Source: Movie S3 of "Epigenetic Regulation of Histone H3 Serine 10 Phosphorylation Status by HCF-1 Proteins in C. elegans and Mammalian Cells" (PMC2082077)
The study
HCF-1 is a transcriptional coregulator that earlier work linked to cell proliferation and division in mammalian cells. The authors study worms carrying deletions in hcf-1, the gene for the worm homolog, to ask what the protein does in animal development.

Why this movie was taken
To follow very early development in one embryo homozygous for the hcf-1 deletion pk924. Its mother was grown at 12 °C, and the embryo was dissected out, mounted on an agarose pad under a coverslip and kept at 12 °C on a cooled stage. It is a single view in DIC (transmitted light), with no fluorescent marker, so grey levels show relief and texture only. Images were captured every 7 s; many frames in the file are duplicates. A counter reading 00000.000 is printed in the first frame, unit not stated. No scale bar is given. The legend for stills from these movies puts the anterior pole at lower right.

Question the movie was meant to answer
How does early development proceed in an embryo lacking normal HCF-1 at 12 °C, and does it differ from wild type?

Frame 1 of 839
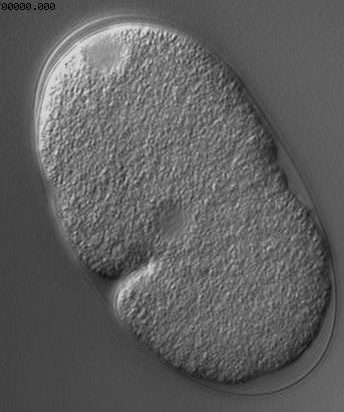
This is a *C. elegans* zygote, a single cell inside its eggshell, packed with yolk granules that give DIC its rough texture and leave the pronuclei as smooth clearings. Normally the sperm-derived centrosomes mark the posterior: the actomyosin cortex relaxes there and flows anteriorly, helping sort PAR proteins into opposing domains. The pronuclei then meet, centre and enter mitosis, and an off-centre spindle cuts a larger AB from a smaller P1. Because the early embryo runs mainly on maternal products, the mother's HCF-1 supply matters as much as the embryo's own genotype. The test is whether polarity, nuclear behaviour, mitosis and cytokinesis still run properly at 12 °C, a temperature that slows wild-type development too.

The zygote is now in pseudocleavage, with polarity apparently under way. A deep ingression on one flank faces a shallower, ruffled one, and the posterior cortex is smooth, as expected when contractility is concentrated anteriorly. The large clearing against the posterior cortex is probably the paternal pronucleus; the smaller one near the furrow tip is probably the maternal pronucleus on its way posteriorly. With no spindle and no nucleus in the anterior half, true cytokinesis is unlikely. Nothing here yet distinguishes the mutant from wild type.

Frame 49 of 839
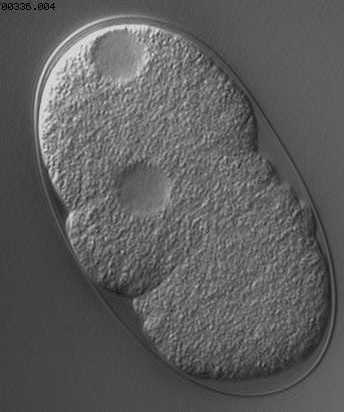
The zygote is bringing its pronuclei together while they expand, still before mitosis. Both have become large, round and similar in size by 336 s (the counter matches seconds at 7 s per frame), as expected when nuclear import and chromatin decondensation fill them, with DNA replication probably under way; sharper focus may add to the maternal pronucleus's early apparent growth. That pronucleus has moved steadily posteriorly, cutting the gap by about a quarter. The paternal one stays near the posterior cortex. In wild type, a slow phase like this precedes a faster, dynein-driven run along sperm-aster microtubules; no such acceleration is visible yet.

The deep ingression held, then opened and became shallower without separating a nucleus, which supports pseudocleavage. Meanwhile the opposite flank deepened and a new notch formed farther posteriorly, so actomyosin is still remodelling the cortex rather than simply relaxing. The posterior cap stays smooth, consistent with polarity. No clear mutant defect appears.

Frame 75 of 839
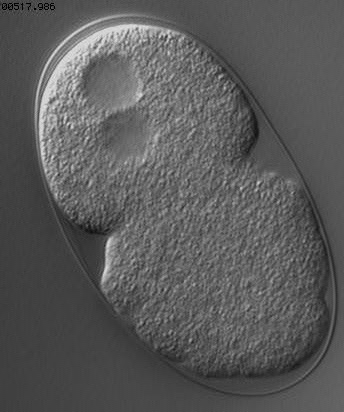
The maternal pronucleus has now made its fast run and met the paternal one in the posterior, completing the approach that was still slow at 336 s. It gained ground gradually until about 420 s, then closed the gap nearly three times as fast, with the pair in contact by about 476 s. This acceleration suggests that sperm-aster microtubules had captured it and dynein was pulling it toward the centrosomes, though DIC shows neither. The paternal pronucleus also left the posterior cortex, as expected if its asters are pushing or pulling it inward. Both nuclei stay round and intact, and centration and rotation still lie ahead.

The cortex first relaxed the old deep ingression, then cut a new one farther posteriorly, opposite the deepening furrow on the other flank. This waist is probably the mature pseudocleavage furrow; the earlier deep fold now looks more like a transient anterior contraction. In wild type this furrow usually relaxes around pronuclear meeting, so its persistence is worth watching, but is not by itself a defect.

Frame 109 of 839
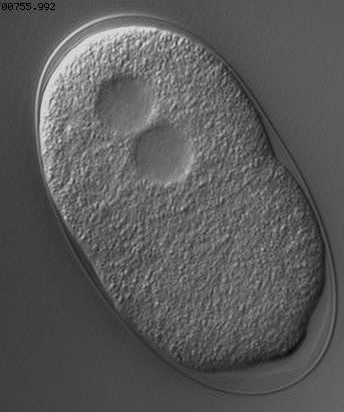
The zygote has begun centring its joined pronuclei while its pseudocleavage furrow relaxes. After pausing near their meeting site, the pair moved anteriorly as a unit, mostly after about 670 s, but they remain well short of mid-cell. The line joining them also turned by roughly 20°. In wild type, dynein pulling along astral microtubules centres the complex and rotates it by about 90°, aligning the centrosomes with the long axis. Here the pronuclei still lie nearly along that axis, so the centrosomes, unseen in DIC, are probably still largely transverse and most of the rotation lies ahead. Both nuclei remain round with sharp boundaries, so envelope breakdown has not occurred.

The furrow held until about 590 s; one flank then opened by 644 s, and the other is now only a shallow dent, easing the earlier concern about persistence. Cytoplasm has refilled the waist while the anterior cortex has drawn back from the eggshell, probably through volume redistribution plus residual anterior contractility. No clear mutant defect appears.

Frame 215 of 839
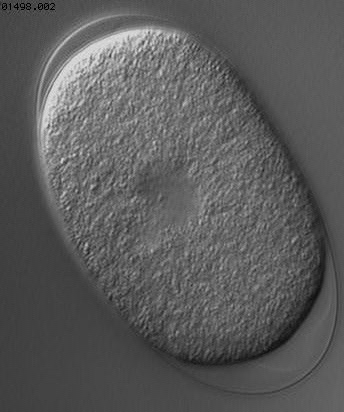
The zygote has carried its joined pronuclei to about mid-cell and lost their outlines, then stayed in what looks like an unusually long early mitosis. By 882 s the pair had moved sharply anteriorly and its joining line had turned roughly another 15°, so centration and rotation are continuing, probably through dynein pulling on astral microtubules. The paternal pronucleus was already blurring while the maternal one stayed sharp, suggesting tilt in depth; by 1008 s only a vague clearing remained near the centre.

That loss fits envelope breakdown, though the cell's flanks blur too, so focus may contribute. A rounder clearing lies just posterior of centre at 1260–1372 s, then near mid-cell as a diffuse, irregular patch. It still has no nuclear edge, so it is more likely a forming spindle region than a nucleus; no clear poles or cleavage furrow are visible.

About 500 s after the outlines vanished, nothing has elongated. In this study's 12 °C wild-type movie, furrowing begins about 400 s after outline loss (5 s per frame), so this mitosis looks delayed. Poorly attached chromosomes holding the spindle checkpoint could explain it; another *C. elegans* mutant lengthens its first mitosis this way (PMC11022077).

The pseudocleavage dent and anterior ruffle have smoothed, consistent with reduced cortical contractility.

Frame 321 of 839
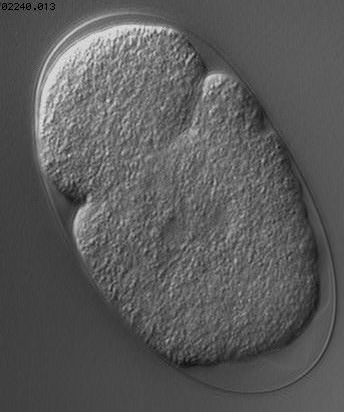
The zygote has finally entered anaphase and is cutting unequally, but its spindle seems to collapse and the furrow misses the nuclear region. By 1736 s the central clearing, so probably a spindle, had stretched along the long axis, and by 1960 s it was long, with a broad anterior and a narrow posterior end. This fits anaphase elongation, in which cortical dynein normally pulls the asters apart, more strongly at the posterior. Furrowing starts about 1000 s after the pronuclear outlines vanished, against about 400 s in this study's 12 °C wild type, so mitosis was prolonged.

The clearing then shortened instead of separating: its posterior limb withdrew after about 2016 s, leaving two small patches by 2128 s, only about 15% of embryo length apart. In the wild-type movie the two clearings end about 35% apart, one per daughter. Chromatin probably failed to separate, though a pole leaving focus could exaggerate this.

The posterior pole flattened and then folded inward, smoothing by 2114 s, while the anterior cortex ruffled, probably a burst of actomyosin contractility at anaphase onset.

Furrows bit in from both flanks, deeper on one, about a third of the way from the posterior pole. Both patches lie anterior to this cut, so the prospective P1 shows no nuclear clearing in this plane. Cortical polarity and spindle alignment look preserved; segregation does not.

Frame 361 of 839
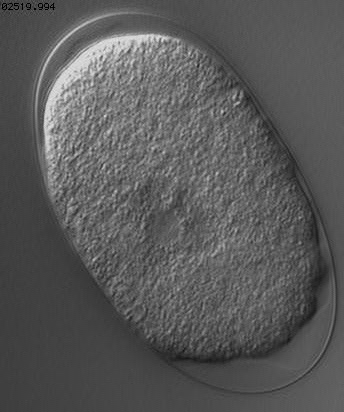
The zygote has failed cytokinesis: its furrow regressed and the prospective AB and P1 have merged back into one undivided cell. The furrow was still deep on both flanks at 2296 s, then stalled. It began opening by 2324–2380 s, flattened on one flank by 2436 s, and was gone from the other by 2520 s. The contractile ring therefore formed and constricted but was never stabilised, unlike a ring that fails to assemble. The wild-type embryo filmed at 12 °C in this study completes this cut, so the failure is a clear defect.

An irregular, multi-lobed clearing has become more distinct near mid-cell, where the two patches had stayed close together, rather than two well-separated round nuclei. No clearing appears in the former posterior part. This strengthens the idea that chromatin never separated across the furrow, which would leave little central spindle there to hold a ring closed; chromatin lying near the furrow is another possibility. The lobes may be poorly segregated chromatin repackaged into fragments or one lobed nucleus, but DIC cannot decide. HCF-1 has been linked to mammalian cell division, so a mitotic role is plausible.

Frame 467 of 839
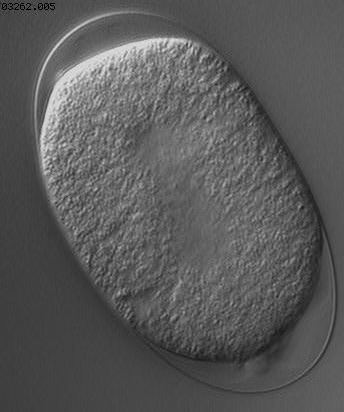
The undivided embryo has run a second cell cycle without dividing: its nuclei regrew, lost their envelopes and entered another mitosis, so the cell-cycle clock survived failed cytokinesis. The lobes near mid-cell swelled by 2772 s into at least three abutting nuclear compartments, sharply bounded at 2884 s. This strengthens the suspicion that the first mitosis segregated or repackaged chromatin abnormally, because clean segregation followed only by furrow regression would be expected to leave two nuclei. DIC cannot tell separate nuclei from a lobed one.

The boundaries dissolved between about 2940 and 3060 s, consistent with envelope breakdown. The clearing then lengthened along the long axis, and by 3262 s it has two broad ends, probably a spindle in anaphase. That took only about 250 s, against more than 700 s from outline loss to elongation in the first mitosis, so the earlier delay belonged to that division rather than to slow mitosis in general. Inheriting two centrosome pairs could make the spindle multipolar, but the poles are not visible. The posterior cortex flattens again, as in the first division, suggesting that polarised cortical forces persist. No convincing furrow has formed yet. The granular body seen intermittently at the anterior cortex is probably a polar body.

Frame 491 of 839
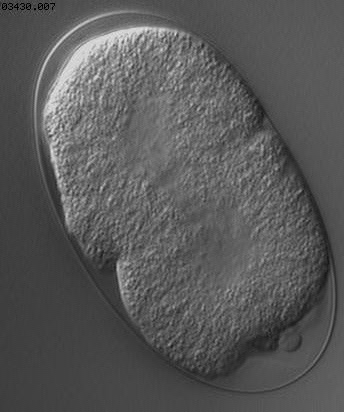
The undivided embryo is now trying cytokinesis again: its second mitosis has moved through anaphase, and furrows are cutting in across the spindle's middle. From 3262 s the two clearings drew apart along the long axis, joined by a fading bridge, as expected when spindle elongation separates the asters. The posterior cortex stayed flattened through about 3346 s, put out small, brief blebs at 3374 s, then rounded up as the anterior cortex ruffled and drew inward, repeating the first division's sequence.

A shallow nick on one flank appeared by about 3400 s, while the other flank only flattened, then folded deeply within 28 s. That burst suggests strong local RhoA-driven actomyosin contraction. The slightly offset furrows straddle the midzone, favouring cytokinesis over pseudocleavage-like ruffling. One furrow plane and two clearings suggest a functionally bipolar spindle despite a probable extra centrosome pair, though clustered or out-of-focus poles remain possible. The first furrow also began well, so completion is the real test.

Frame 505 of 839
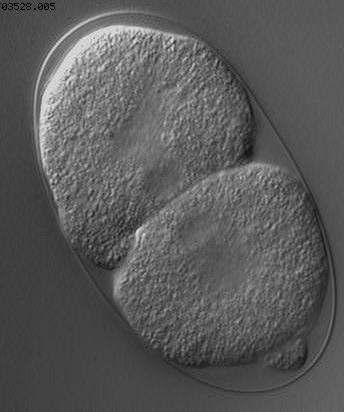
The embryo now seems to be completing the cut it failed to make in its first mitosis: the furrows have met in this view, leaving two rounded cells. Ingression was gradual until 3472 s. By 3500 s the lagging flank had folded in deeply, and by 3528 s a sharp boundary spans the embryo. This shows that the contractile ring machinery can work here, so the first failure was probably specific to that mitosis, perhaps from obstructing chromatin or a weak midzone. The ring could still be open out of focus, and regression remains possible.

The two cells look nearly equal, with the posterior one perhaps slightly larger, so the normal AB-larger asymmetry is not evident, and calling them AB and P1 would be unsafe. Each has a small smooth patch between its large clearing and the new boundary, probably reforming nuclei beside their centrosomes. Anteriorly, the cortex has smoothed, while a granular lobe emerged by 3500 s, either extruded cytoplasm or a polar body coming into focus.

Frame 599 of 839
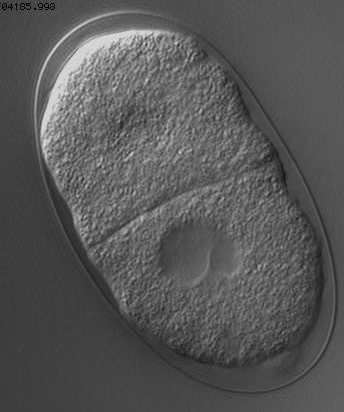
The second cytokinesis has held: both cells have left mitosis, and the boundary between them stays sharp across the embryo about 650 s after the furrows met, making regression like the first much less likely. The notches at its edges fill by about 4074 s as the rounded cells flatten against each other, as wild-type AB and P1 do once mitotic cortical tension falls and adhesion spreads the contact.

The smooth patches beside the boundary were indeed reforming nuclei, the posterior one distinct by 3752 s. The anterior cell's nucleus rounds by 3864 s and then swells, probably through nuclear import, showing two unequal, abutting compartments from 3976 s. A wild-type blastomere has one nucleus, so chromatin was again probably packaged separately or missegregated, perhaps a legacy of the failed first division.

The posterior nucleus fades by 3864 s, leaving only a vague central patch. It probably left focus; early envelope breakdown there is possible but unexpected, since wild-type AB normally enters mitosis before P1.

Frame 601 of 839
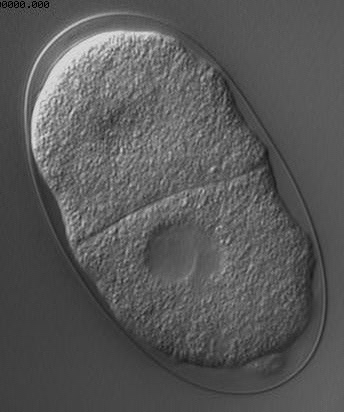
The two-cell embryo has not visibly advanced, although the recording has restarted: the counter is back to zero and the view has been reframed, carrying embryo and eggshell together. The yolk granules still partly match their previous arrangement, as they do elsewhere over some tens of seconds, so the gap was probably well under a couple of minutes. Later clock readings count from this restart and cannot simply be added to the earlier ones.

The anterior cell still holds its two unequal, abutting nuclear compartments at about the same size, with a curved partition between them, so the abnormal nuclear packaging persists. The smaller compartment's edge is softer, which a slight refocus would explain; it is not evidence of envelope breakdown. The posterior cell shows only the same vague central patch, with no spindle-like clearing or rounding to suggest mitosis, which favours an out-of-focus nucleus. The boundary between the cells remains complete, so the second cytokinesis still holds. The small granular body at the anterior pole, now clearer, is probably a polar body.

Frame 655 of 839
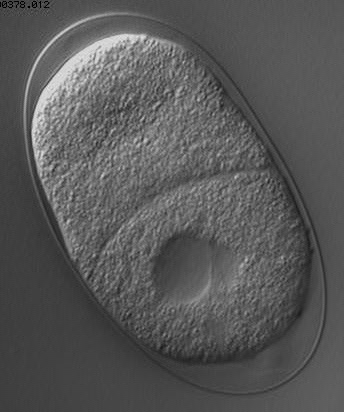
The anterior cell is rounding up while its nuclei grow and move toward its centre, probably in late interphase or prophase. Its nearly straight boundary bends steadily over 378 s into an arc bulging into the posterior cell, while its rippled anterior flank smooths by about 196 s. This suggests that its cortical tension or pressure now exceeds its neighbour's, much as wild-type AB stiffens and rounds ahead of P1. A softening posterior cell could produce the same curve.

The paired nuclei are roughly 15% wider and still sharply bounded, so the envelopes have not broken down. The partition has straightened but persists, showing that the compartments have not fused. Their movement away from the cell boundary suggests microtubule-based centration; a faint smooth patch on their anterior side could be a centrosome region, but this is tentative.

The posterior cell shows no distinct nucleus or spindle, only a vague band that broadens obliquely. Its mitotic stage remains unreadable, and no new division has begun in either cell.

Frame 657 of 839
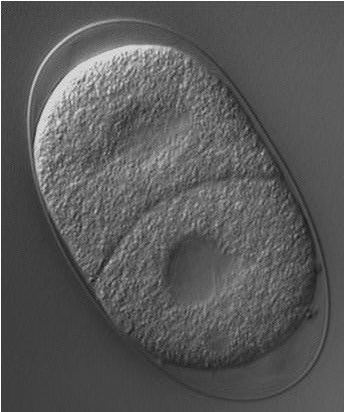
The two-cell embryo appears to be nearing its next mitoses, though the recording breaks again here: the counter is gone and the view has been reframed, moving embryo and eggshell together. The yolk pattern still partly matches across the break, so the skipped time was probably short, but it cannot be read exactly.

In the anterior cell, only a faint trace of the partition between the nuclear compartments remains and the smaller one has blurred into the cytoplasm, while the larger keeps a fairly clear outline. The paired envelopes may be starting to break down, or the smaller compartment may have left focus; fusion is not shown. A small smooth patch nearer the anterior cortex persists, making a centrosome region more plausible.

The posterior cell's vague band is now a more distinct, elongated clearing, roughly across the embryo's long axis. It could be an early spindle or a nucleus coming into focus. If a spindle, it is oriented as in wild-type AB, not the longitudinal P1. The cell boundary stays complete and bulges posteriorly, and neither cell has a cleavage furrow.

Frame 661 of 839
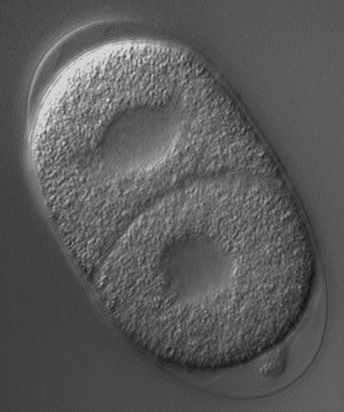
The two-cell embryo has not visibly advanced over these roughly 28 s; a change of focal plane has instead brought the posterior cell's nuclear region into view. Its vague clearing becomes large and distinct between neighbouring frames, far too fast for nuclear growth, while the polar body appears at the anterior pole and the eggshell blurs. I therefore withdraw the possible transverse spindle: this broad, yolk-free region has no visible poles and is more likely a nucleus, or one just losing its envelope.

Its outline is irregular, drawn to a corner toward one flank, which could reflect lobed packaging, centrosome-linked pulling or early envelope breakdown. The anterior clearing now looks single, with a ragged edge and no partition. That fits breakdown of the paired envelopes, but this plane may simply miss the smaller compartment. Both cells are probably close to mitotic entry, yet their order cannot be read. The boundary between them still holds, with no new furrow.

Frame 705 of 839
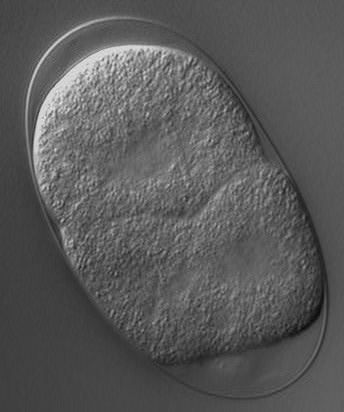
The anterior cell has gone through mitosis ahead of its sister and appears to be starting to divide across the embryo's width. Its clearing stayed nearly central and gradually lost its edge for about 150 s, as expected when the envelope breaks down. It then moved toward one flank while a fainter smooth patch appeared opposite, probably the two ends of a transverse anaphase spindle.

Over the last 100 s or so, that cell broadened, its anterior cortex flattened sharply and its curved boundary with the posterior cell bent inward at the middle, between two bulges. The indentation is probably an early furrow, though spindle elongation alone could contribute. Transverse, anterior-first division resembles wild-type AB, so some AB-like behaviour may survive despite the failed first cleavage.

The posterior cell's clearing became diffuse and oblique, consistent with mitosis, but it shows no furrow and its spindle orientation remains unreadable. Whether the anterior chromatin separates cleanly is also invisible.

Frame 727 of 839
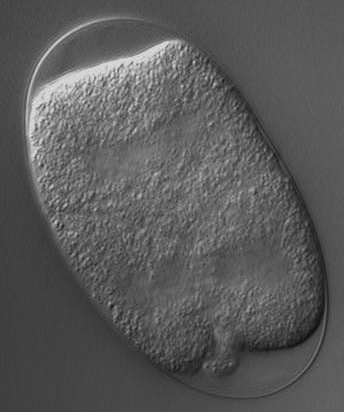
The anterior cell is now in cytokinesis, supporting the transverse anaphase proposed earlier. Over roughly 150 s a notch opened in its flattened anterior cortex, became a cleft within about 80 s, then deepened more slowly between two separated clearings, probably the spindle ends. Meanwhile the inner indentation sharpened into a V before fading, so the ring was probably closing from both sides. A granular lobe, probably the polar body, sits in the cleft. The cut is incomplete.

The posterior cell follows about two and a half minutes behind, judged by cortical flattening, if frames remain 7 s apart. That keeps the AB-then-P1 order, but the gap is shorter than the roughly four minutes between AB and P1 furrows in this study's 12 °C wild-type movie. In other work, more equal AB and P1 sizes shrink this lag (PMC7972452), which may apply to these near-equal cells. Its clearing stretched sideways and somewhat obliquely, while its posterior cortex flattened sharply over the last 80 s. This suggests anaphase on a largely transverse spindle, whereas wild-type P1 divides longitudinally; its poles remain unseen.

The boundary between the cells is almost lost and its edge notches have filled. Tilting or flattening could hide it, but membrane regression, as in the first division, cannot be excluded.

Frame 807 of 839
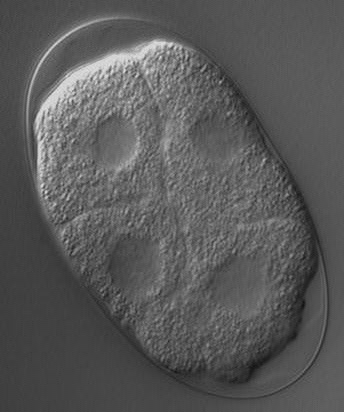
The embryo has gone from two cells to four, one visible nucleus in each, so both cells completed cytokinesis despite the failed first one. The anterior cleft becomes a continuous membrane within about 190 s. The posterior cell cuts inward from its flattened cortex by about 90 s; its new boundary then extends until it meets the anterior one. The older cross-boundary reappears, so it was hidden, not regressing as I feared.

Rounded nuclei form and enlarge, as expected after mitosis; the smooth patch briefly beside one posterior nucleus is probably its centrosome region. No partitions are visible, but DIC cannot show ploidy. The clefts then fill as the daughters relax and adhere.

The posterior cell did divide transversely, parallel to its sister, giving a near-square layout with similar-sized daughters. Wild-type P1 rotates its spindle and divides unequally, so P1-like behaviour is probably lost, perhaps through disturbed PAR inheritance after the failed cleavage.

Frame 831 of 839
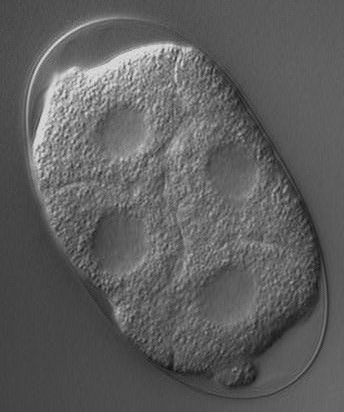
The four cells remain in interphase while shifting from a near-square toward a diamond arrangement. Over about 170 s their nuclei and boundaries turn together around the embryo's centre. One posterior-pair daughter spreads across the posterior pole while its sister moves anteriorly along the flank; the anterior pair makes the matching shift. The polar body stays nearly in place, so the whole embryo and shell did not simply rotate.

Kinks in the midline boundary suggest that changing cortical tension and adhesion are reshaping the contacts, with the oval eggshell guiding the packing. The posterior cortex becomes angular, with a late local protrusion, consistent with uneven contractility. A wild-type four-cell embryo is also diamond-shaped, but from staggered spindle orientations; this later resemblance does not restore P1-like division.

The most posterior nucleus enlarges modestly, probably by import, and all four nuclei remain round without visible partitions. No cell has entered mitosis, and division timing cannot yet reveal their fates.

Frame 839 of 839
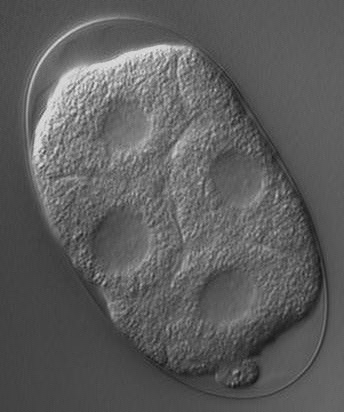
The four cells stay in interphase as the posterior cortex relaxes, and the turning of the cell arrangement has nearly stopped. Over about 56 s, the angular protrusion on the most posterior cell softens steadily into a rounded shoulder, so it was probably a brief contractile bleb or fold rather than a furrow. The two middle cells keep their contact across the embryo's centre, separating the end cells and holding the diamond. Their nuclei stay round and bounded, with only slight shifts, so no mitotic entry is visible before the recording ends.

This embryo therefore polarised, centred its pronuclei and kept cycling, but its first mitosis was prolonged, its clearings failed to separate and its furrow regressed; it then packaged nuclei abnormally and divided both cells transversely. The later oddities could all follow from that first division and any extra centrosomes or ploidy. The study's 12 °C wild-type embryo divides normally, but so does the *pk924* embryo in the companion movie, which reaches four cells after a complete first cleavage. The failure is therefore not inevitable without HCF-1, and linking it to HCF-1, probably through mitosis or its gene regulation, needs counts over many embryos.

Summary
The *C. elegans* zygote uses sperm-cued cortical polarity to place its spindle, which then directs an actomyosin ring to cut an unequal pair, AB and P1. This embryo began that programme: it formed a pseudocleavage furrow, its pronuclei met by about 476 s, and they reached mid-cell and lost their outlines by about 1008 s. Mitosis then dragged on: the spindle region elongated only from about 1736 s and furrows appeared near 2000 s. The elongated clearing shortened again into two close patches, both anterior to an off-centre furrow. That furrow was deep by 2240 s, then regressed by 2520 s, leaving one cell with at least three apparent nuclear compartments by 2884 s.

The cell cycle continued. A second mitosis ran at a normal-looking pace, lengthening along the long axis by 3262 s; its clearings separated fully and furrows met by 3528 s, leaving two nearly equal cells. At 4186 s the anterior cell held two abutting nuclear compartments. After two breaks, probably short, the anterior cell divided transversely, its furrow beginning near frame 705, and the posterior cell followed about two and a half minutes behind. Four single-nucleus cells were present by frame 807; they turned into a diamond and stayed in interphase.

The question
Early development of this embryo clearly departs from wild type at 12 °C. Pronuclear migration, cortical polarity and spindle alignment look broadly normal, but the first mitosis is slow: about 1000 s from pronuclear outline loss to furrowing, against about 400 s in the study's wild-type movie (5 s per frame). It is also long relative to its own pronuclear phase, roughly 1.9 times the meeting-to-breakdown interval against 0.9 in wild type. Segregation and cytokinesis then fail (frames 281–361), followed by abnormal nuclear packaging (frames 467 and 599) and near-equal, transverse divisions (frames 705–807). Later cytokineses succeed, so the division machinery is not simply absent. The companion *pk924* embryo completes its first cleavage and reaches four cells, so the defect is variable. One embryo cannot show how often it happens or prove that HCF-1 loss causes it. DIC hides chromosomes and microtubules, so whether attachment, segregation, midzone or ring fails first is unknown.

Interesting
1. The first furrow regressed after a slow mitosis whose clearings fell back together, about 15% of embryo length apart; the second mitosis took about 400 s from breakdown to furrowing, separated its clearings by about 35%, and its furrow held. Poorly attached or unseparated chromatin could delay anaphase through the spindle checkpoint and leave no midzone to stabilise the ring. The delay and regression are clear; the cause is a guess. Imaging histone, tubulin and myosin reporters in *pk924* embryos, with and without checkpoint depletion (*mdf-2*), would test it.

2. The second mitosis made one furrow plane and two cells, although failed cytokinesis should leave an extra centrosome pair. Poles may have clustered, or extra poles may lie out of focus. Confidence is moderate for the single furrow, low for clustering. Volumetric imaging of centrosome and spindle markers would decide.

3. The posterior cell divided transversely and nearly equally, yet still after its anterior sister, by about two and a half minutes against roughly four in the wild-type movie. The shorter lag fits near-equal cells, because size is one known source of AB–P1 asynchrony (PMC7972452), while some polarity or unequal DNA content may maintain the order. The layout is clear; the timing assumes an unchanged frame interval after the counter disappears. PAR-2, PIE-1 and histone imaging, compared with wild-type embryos whose first cytokinesis is transiently blocked, would separate HCF-1 effects from consequences of the failure.

